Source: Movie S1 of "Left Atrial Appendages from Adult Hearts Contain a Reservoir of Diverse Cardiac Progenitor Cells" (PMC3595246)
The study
The authors remove left atrial appendages, small pouches of the heart's atrium, from adult C57BL/6 mice, digest the pieces with stronger or weaker enzyme mixes, and culture the cells that grow out. They study these putative cardiac progenitor cells by their markers, growth and response to differentiation agents.

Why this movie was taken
It belongs to the differentiation experiments. It shows cells of the population the authors call Type A, grown mainly from explants given the stronger digestion (0.25% trypsin and 0.1% collagenase D). In these experiments Type A cells were given dexamethasone (25 nM, 48 h), starting one week after passage; the treatment and culture age are not stated for this clip. It is a single-panel, greyscale transmitted-light view of live cells, with no visible fluorescent marker or colour code. No clock, frame interval or scale bar is given, so real speed and size are unknown. The caption does not name individual structures in the field.

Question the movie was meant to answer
How do Type A cells in the differentiation experiments behave over the recording, and does their behaviour differ between cells or over time?

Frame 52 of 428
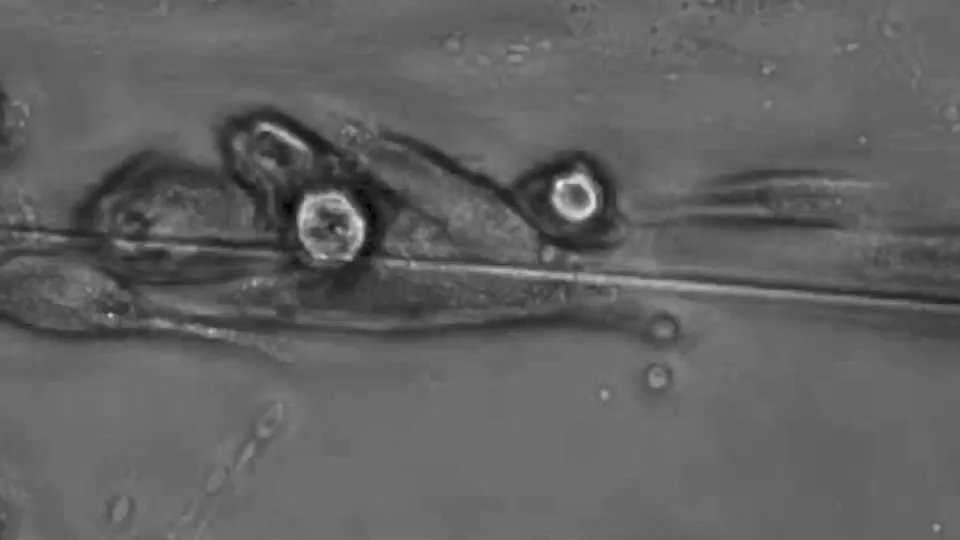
These are cells grown from the adult mouse left atrial appendage, a putative progenitor population. The movie's opening card says it shows mild spontaneous contractions of a differentiated Type A cell; that is the authors' reading, and it does not point to a cell. Dexamethasone, if this culture received it, acts through the glucocorticoid receptor, which enters the nucleus and changes transcription. Its cardiac effect differs between cultures: in one study of adult mouse Sca-1+ heart cells, it and several other agents, alone or combined, gave no mature beating cardiomyocytes (PMC3182214). A cell that became a working cardiomyocyte would assemble sarcomeres and cycle calcium through its membrane and sarcoplasmic reticulum, so it could shorten rhythmically. Cells that stayed mesenchymal would instead crawl, spread or pull slowly on their substrate. Motion alone cannot prove cell identity.

At this moment the population is mixed in shape. Several cells are well attached and drawn out along a common axis, with granular cytoplasm and tapering ends, while a broad, domed cell lies beside them. Two compact, refractile cells sit against this cluster, so they are rounded and weakly spread; they could be loosely attached, dividing or dying. The long, straight strand crossing the group may be a taut process or fibre, or a scratch in the dish that guides alignment. I see no clear striations, and a single frame cannot show whether any cell contracts.

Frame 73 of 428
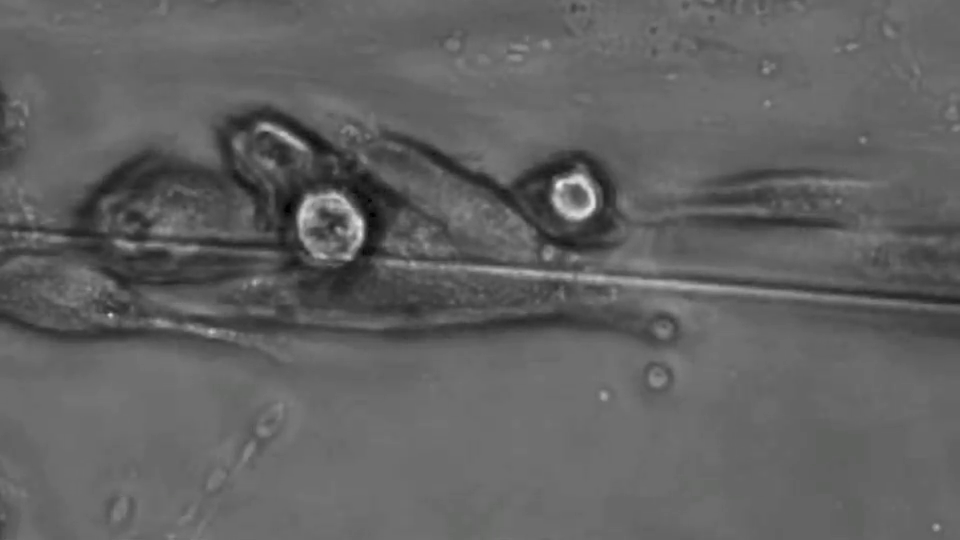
The long cell beneath the strand is not quite still: the middle of its free edge bows outward and inward about once every ten frames, while its tapered ends stay put. The swing is tiny, about one hundredth of a rounded cell's width. A weakly beating spindle cell could do this, with fixed ends and shortening felt mainly along an unattached edge. However, the whole field, including debris and the strand, rocks faintly at a similar pace, so stage or medium vibration could be fluttering a loosely held edge. A repeating rhythm alone does not choose between them.

The elongated cell above keeps its length apart from this shared rocking, and the domed cell holds its outline. Steady actomyosin tension, balanced by adhesion to the dish, would be enough to hold these shapes.

The two rounded cells remain refractile without a cleavage furrow or blebbing, so nothing yet favours division or active death over simple weak attachment. The frame interval is unknown, so the rhythm cannot be turned into a beating rate.

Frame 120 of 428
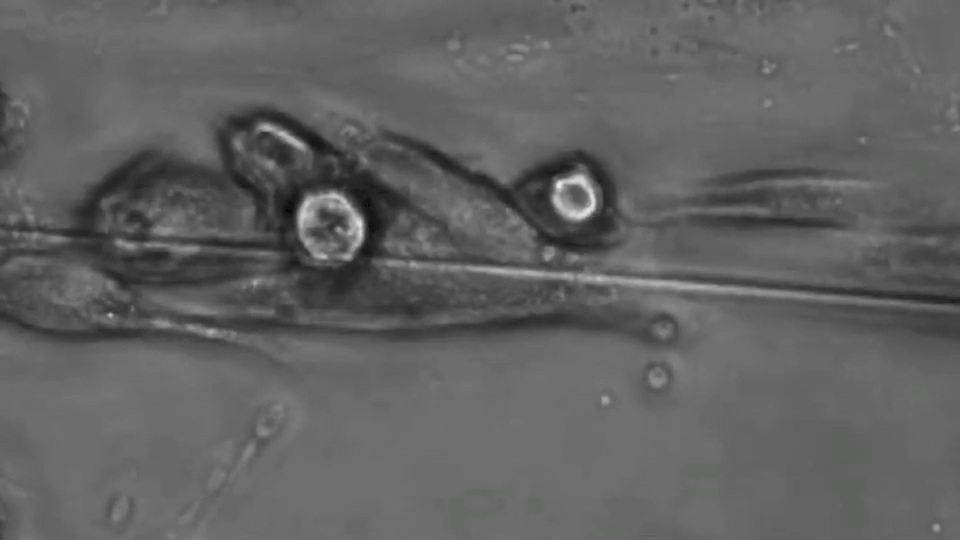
The long cell beneath the strand keeps its rhythm, bowing the middle of its free edge out and back five times in this interval with its ends fixed. The surrounding field now rocks less than before, yet the edge still moves several times as far as the debris or the other cells. That leaves room for a weak beat in this cell, although a soft, poorly attached edge could also respond more strongly to vibration than firmly stuck objects do.

The domed cell begins a different kind of movement. Its outer end and the granular cytoplasm within it creep along the strand toward the neighbouring rounded cell, by about 0.3% of the cell's length, without springing back. This is probably slow retraction driven by actomyosin, not a twitch.

The elongated cell stays in place. The two compact cells show no furrow or blebs; persistent contact makes weak attachment more likely than free floating, and viability remains unresolved. The strand stays straight, which fits either a tense fibre or a scratch.

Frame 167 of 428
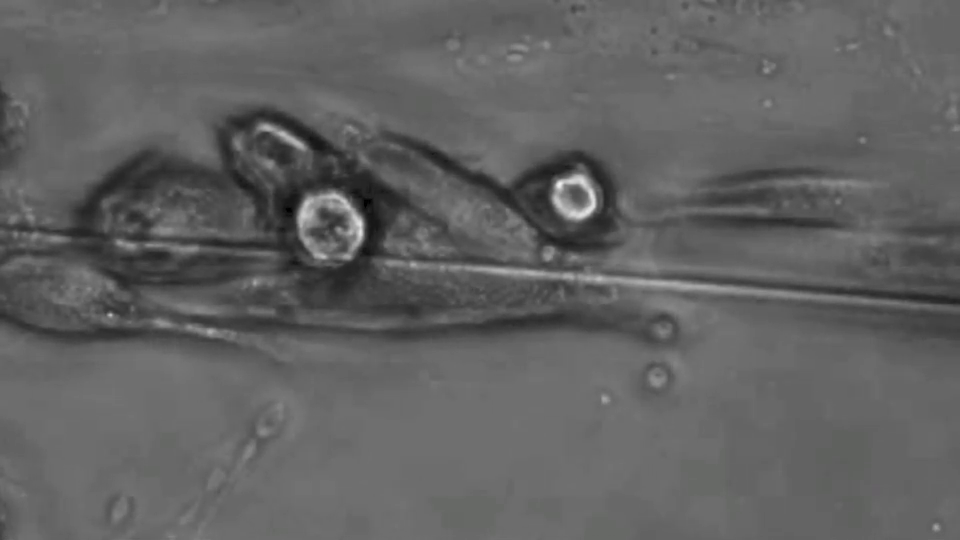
The long cell beneath the strand swings its free edge more strongly near the middle of this interval, in and out about every ten frames, while its ends stay anchored. The faint rocking of the whole field grows at the same time. That shared rise favours an outside push on a loosely held edge, since a cell's own beat should not strengthen along with movement of distant debris.

The domed cell continues to creep toward the rounded cell. Its outer end and cytoplasm have now moved about 0.5% of its length since the start, while its inner border next to the rounded cell has moved much less. The cell is therefore being compressed along the strand, as expected if its far end is losing its grip or being pulled in.

Faint oblique texture inside the long cell could hint at aligned cytoskeletal bundles, but it comes and goes at about the level of compression flicker, so I would not call it sarcomeric striation. The elongated cell keeps its length and its contact with the right-hand rounded cell, and neither rounded cell furrows or blebs.

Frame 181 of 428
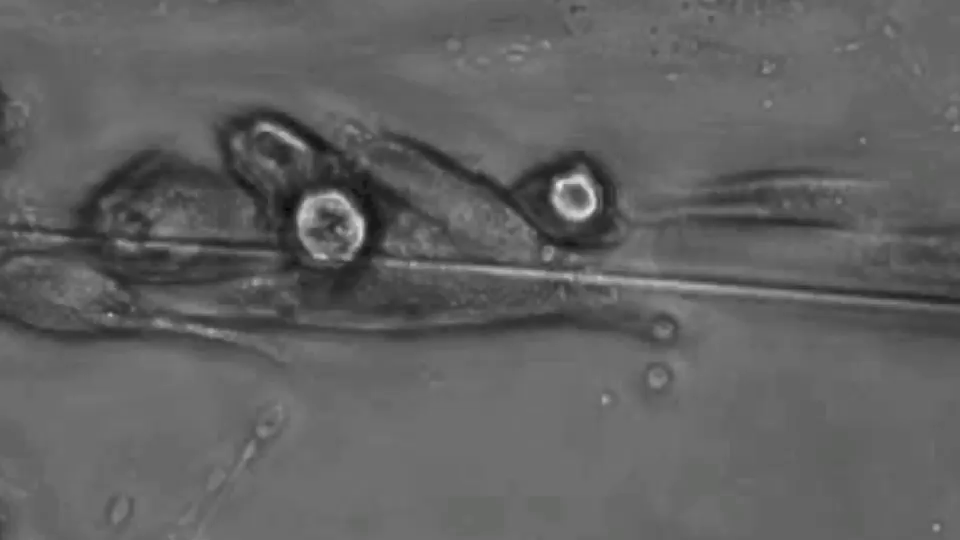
The long cell beneath the strand makes two more inward and outward swings, and the movement at the end of the interval is one of them. The middle of its free edge lies inward around frame 175, moves out and is at its outermost at frame 181, while both ends stay put. This is real edge displacement, already under way before the image texture refreshes across the field at that frame.

The swing is among the larger ones so far, and field-wide rocking is also at its strongest. The edge seems to follow the rocking slightly late, by about a frame or less. That order suits a soft edge being shaken better than a cell driving the motion, but a weak beat in the same rhythm is not excluded.

The elongated cell keeps its length and contacts beyond the shared rocking, and neither rounded cell furrows or blebs. The domed cell, which had been creeping toward the rounded cell, shows little further shift over these few frames.

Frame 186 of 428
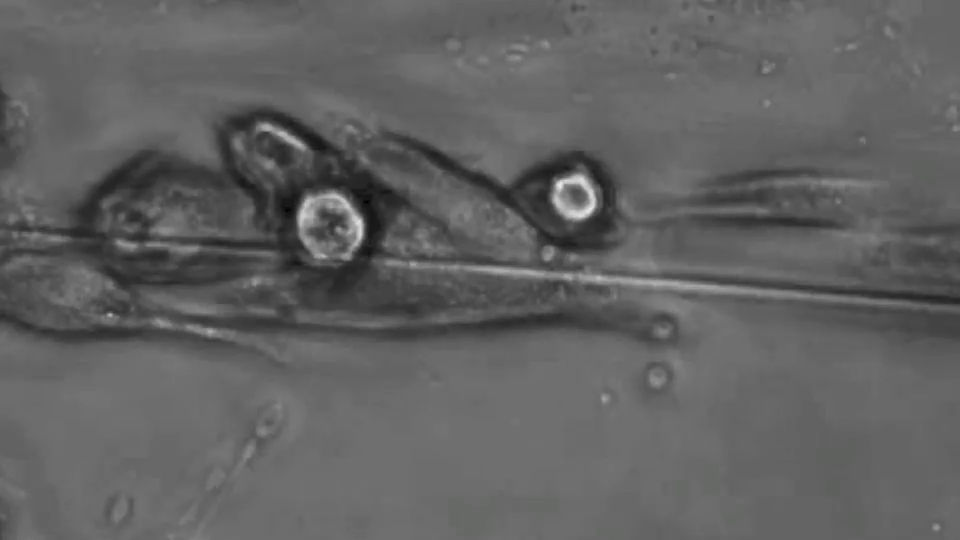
The long cell beneath the strand swings its free edge back inward, from its outermost position at frame 181 to its innermost at frame 186, with both ends fixed. This half-cycle is one of the largest in the clip so far, yet it spans only about one and a half hundredths of a rounded cell's width. The pale band inside the edge moves with it, so the earlier outward shift did reverse.

A twitch and relaxation would reverse too, so the return alone does not establish a beat. The whole field rocks in step and is still near its strongest, while the elongated cell above and the rounded cells show little beyond that shared rocking. Passive flutter of a weakly attached edge therefore remains the likelier cause, with a mild contraction confined to this cell as the alternative.

The rounded cells show no furrow or blebs.

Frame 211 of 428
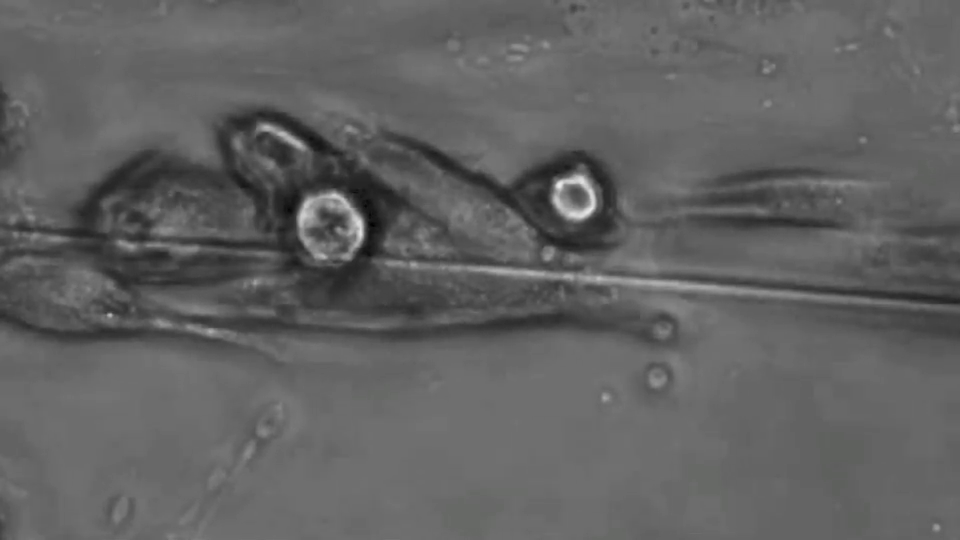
The long cell beneath the strand repeats its movement: the middle of its free edge swings outward near frames 190, 202 and 211, returning inward between. The spacing stays close to ten frames, so the rhythm is steady, and the swings shrink after the first. The rocking of the field weakens with them.

A regularly paced cardiomyocyte would also keep even intervals. What argues against that reading is the shared rhythm and shared fading with inert debris. What keeps it open is that the edge moves several times as far as anything else, and only along its middle.

The domed cell creeps on toward the rounded cell, now about 0.7% of its length from where it began, without recoil. The elongated cell keeps its contact with the right-hand rounded cell, and no pull is visibly passed between neighbours. Both rounded cells keep smooth outlines without furrows or blebs.

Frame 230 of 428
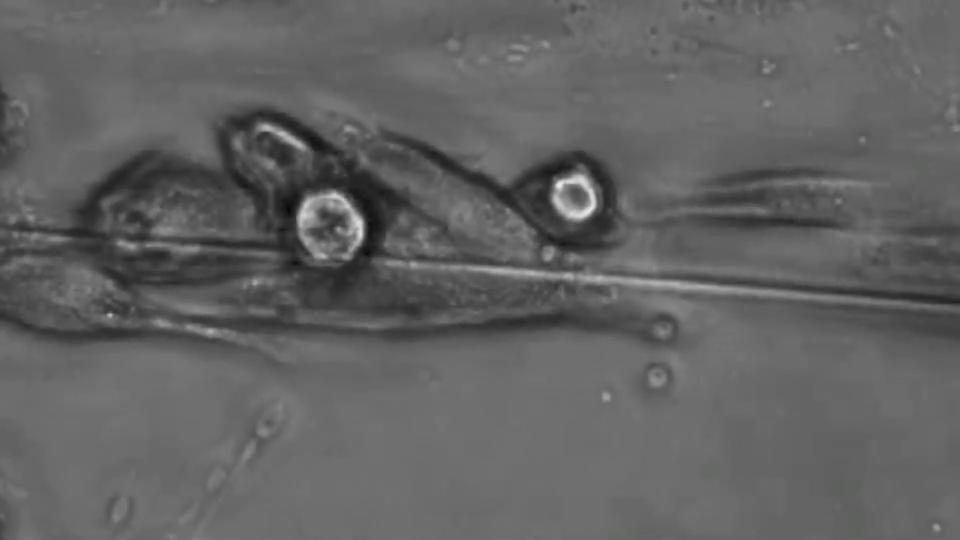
The long cell beneath the strand continues its small rhythmic sway, with another outward swing of its free edge near frame 221 and its ends anchored. The domed cell keeps drawing its outer end toward the rounded cell, and its cytoplasm moves with it, so this is transport of the cell body and not a change in texture alone. Its inner border hardly moves, which means the cell is shortening slightly along the strand.

These two movements differ in kind. The sway reverses every ten frames and is shared, more weakly, by the whole field; the creep goes one way and belongs to the domed cell alone. Steady actomyosin pull against a weakening far attachment would probably explain the creep without any calcium-driven beat, and neither movement settles cell fate.

The elongated cell keeps its contact with the right-hand rounded cell, and neither rounded cell furrows, blebs or spreads. A sudden patchy change on cell-free substrate at the end of the interval is compression noise.

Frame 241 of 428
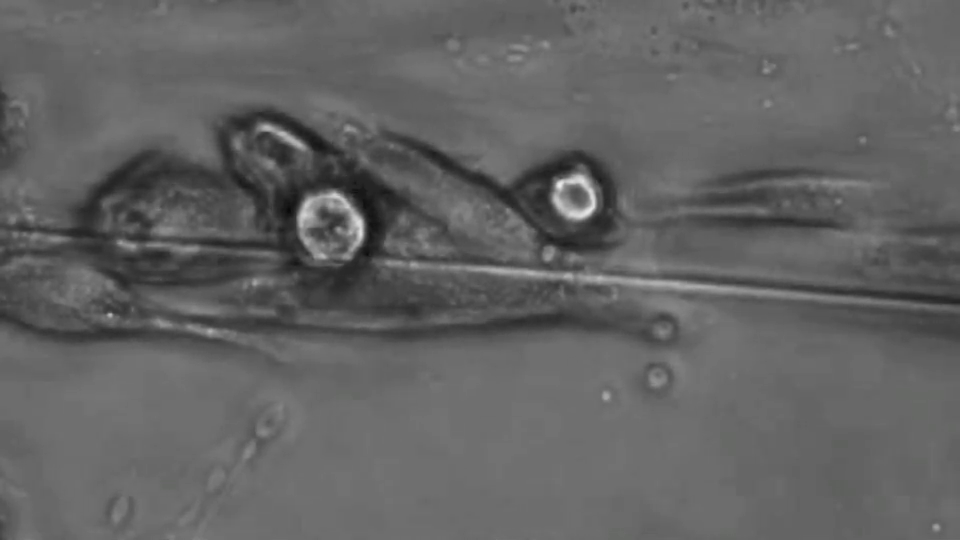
The long cell beneath the strand swings its free edge inward by about frame 237 and outward again by frame 241, with its ends fixed. The outward shift along part of that edge is therefore one more turn of the ten-frame sway. The swing is modest, as is the field's rocking, so its size again gives little reason to separate it from vibration.

The domed cell's grain looks slightly rearranged while its cytoplasm continues its slow drift toward the rounded cell. The drift can account for some of that change, and compression for the rest; the cell does not shorten and relax.

The elongated cell keeps its length and its contact with the right-hand rounded cell, and neither rounded cell furrows, blebs or spreads. The population now shows one rhythmic movement whose cause is uncertain, and one slow retraction.

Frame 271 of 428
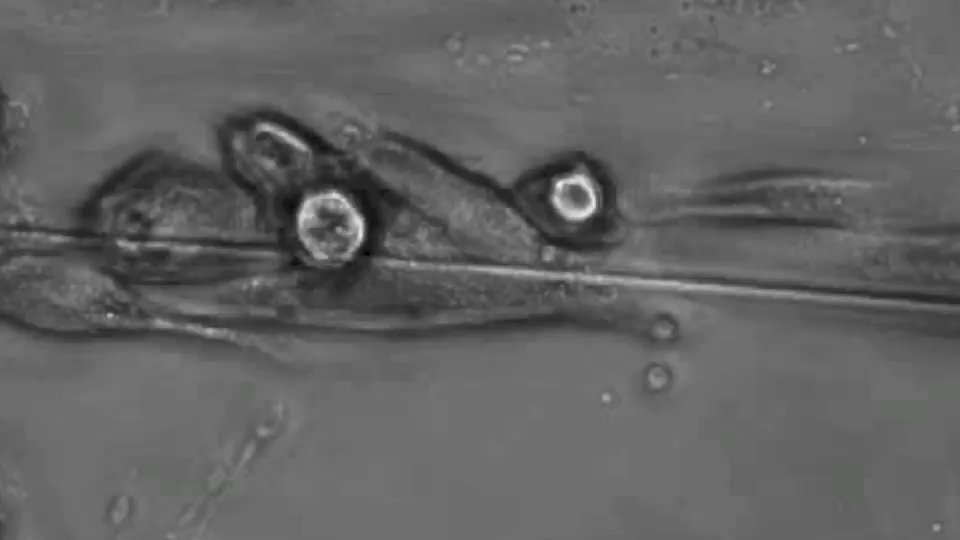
The long cell beneath the strand does move back after its outward shift: its free edge is inward again by about frame 247 and completes further swings before frame 271. The movement thus rises and falls as a twitch would, when calcium is pumped back and crossbridges release. It also rises and falls as a shaken edge would, and the in-step rocking of debris still favours shaking.

The domed cell's outer end has now crept about 0.9% of the cell's length toward the rounded cell. At the very end its grain coarsens abruptly, but every object and the bare substrate change in the same frame. Such whole-field changes recur every ninety frames, at 91, 181 and 271, which marks a video refresh and not a beat.

The left-hand rounded cell, which the domed cell approaches, begins to shift very slightly away from the strand. It may be being nudged or pulled by its neighbours. Both rounded cells stay free of furrows and blebs.

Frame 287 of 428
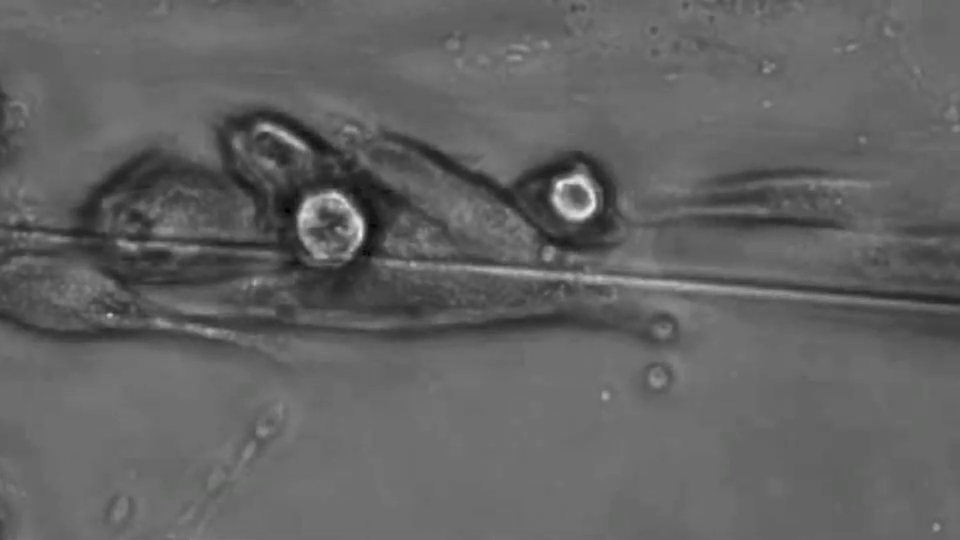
The long cell beneath the strand continues its sway, with its free edge outward near frames 272 and 281 and inward between, and its ends anchored. The domed cell makes no abrupt movement after its grain coarsened, so that change was not the start of a twitch. Its slow approach to the rounded cell goes on, though too little over these few frames to add anything new.

The elongated cell keeps its contact with the right-hand rounded cell and moves only with the faint rocking of the field. Neither rounded cell furrows, blebs or flattens. Frequent, strong beating would displace attached neighbours, and none is displaced; only a weak movement in the long cell remains a candidate.

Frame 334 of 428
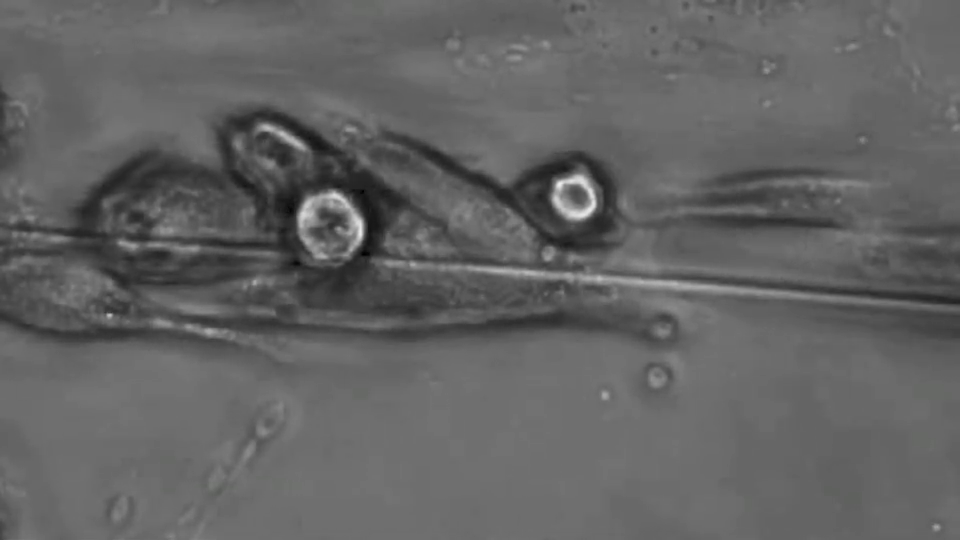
The long cell beneath the strand goes through five more swings of its free edge. They are weakest around frame 300, when the field also rocks least, and recover toward the end. The rhythm is not lost, but its strength again tracks the movement of inert objects, which adds to the case for a passive flutter.

The domed cell's outer end has now crept about 1.1% of the cell's length from its first position, at a nearly constant pace and without recoil. A twitch would have reversed by now, so this is better called retraction or slow shortening. Its interior has travelled almost as far as its margin, while its inner border lags behind.

The left-hand rounded cell has shifted a little further from the strand. Both rounded cells stay refractile, with no furrow, blebs or flattening. A cell settling onto the dish would be expected to spread as its integrin adhesions grow, so they show no sign of strengthening their attachment.

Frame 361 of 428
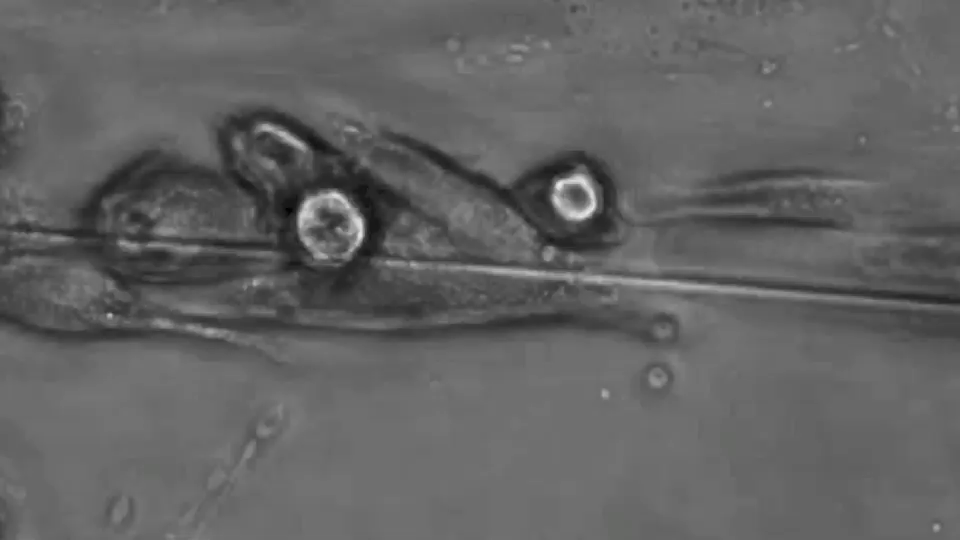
The domed cell keeps creeping toward the rounded cell, while its border with the compact cell above holds. It seems to be closing the distance by compressing its own length, since its inner border still moves much less than its outer end. At the very end it loses some fine grain, but so do the other cells and the bare substrate in the same frame, ninety frames after the last such change. A video refresh explains this, and no outline moves with it.

The long cell beneath the strand adds two more swings of its free edge, near frames 343 and 352, with its ends still fixed. The rounded cells stay refractile without furrows or blebs. Differentiation without beating, or calcium cycling too weak to move a cell, would look the same in the cells that stay still.

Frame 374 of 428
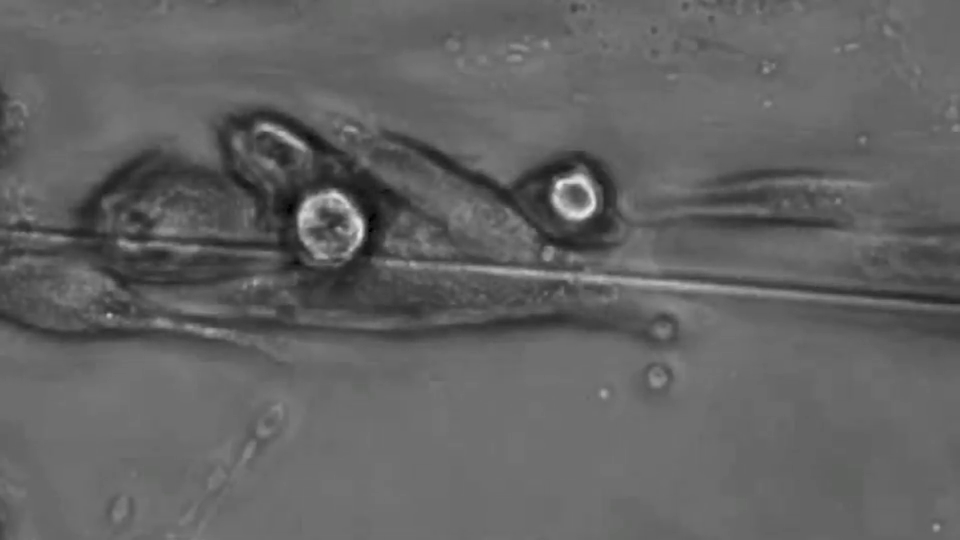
The long cell beneath the strand keeps up its ten-frame sway, with its free edge outward near frames 362 and 372 and its ends anchored. The domed cell shows no recoil after its loss of grain; its outer end simply continues its one-way approach to the rounded cell, now a little over 1.2% of its length from the start. Faint vertical banding near the domed cell's right side follows the image grid rather than the cell's long axis, so I would not read it as sarcomeres.

The elongated cell keeps its edges and contacts, and both rounded cells remain refractile without furrows or blebs. The left-hand one continues to ease away from the strand. The cells therefore do differ in motion: one retracts slowly, one sways at its free edge, and most stay in balance. None of this decides their differentiation state.

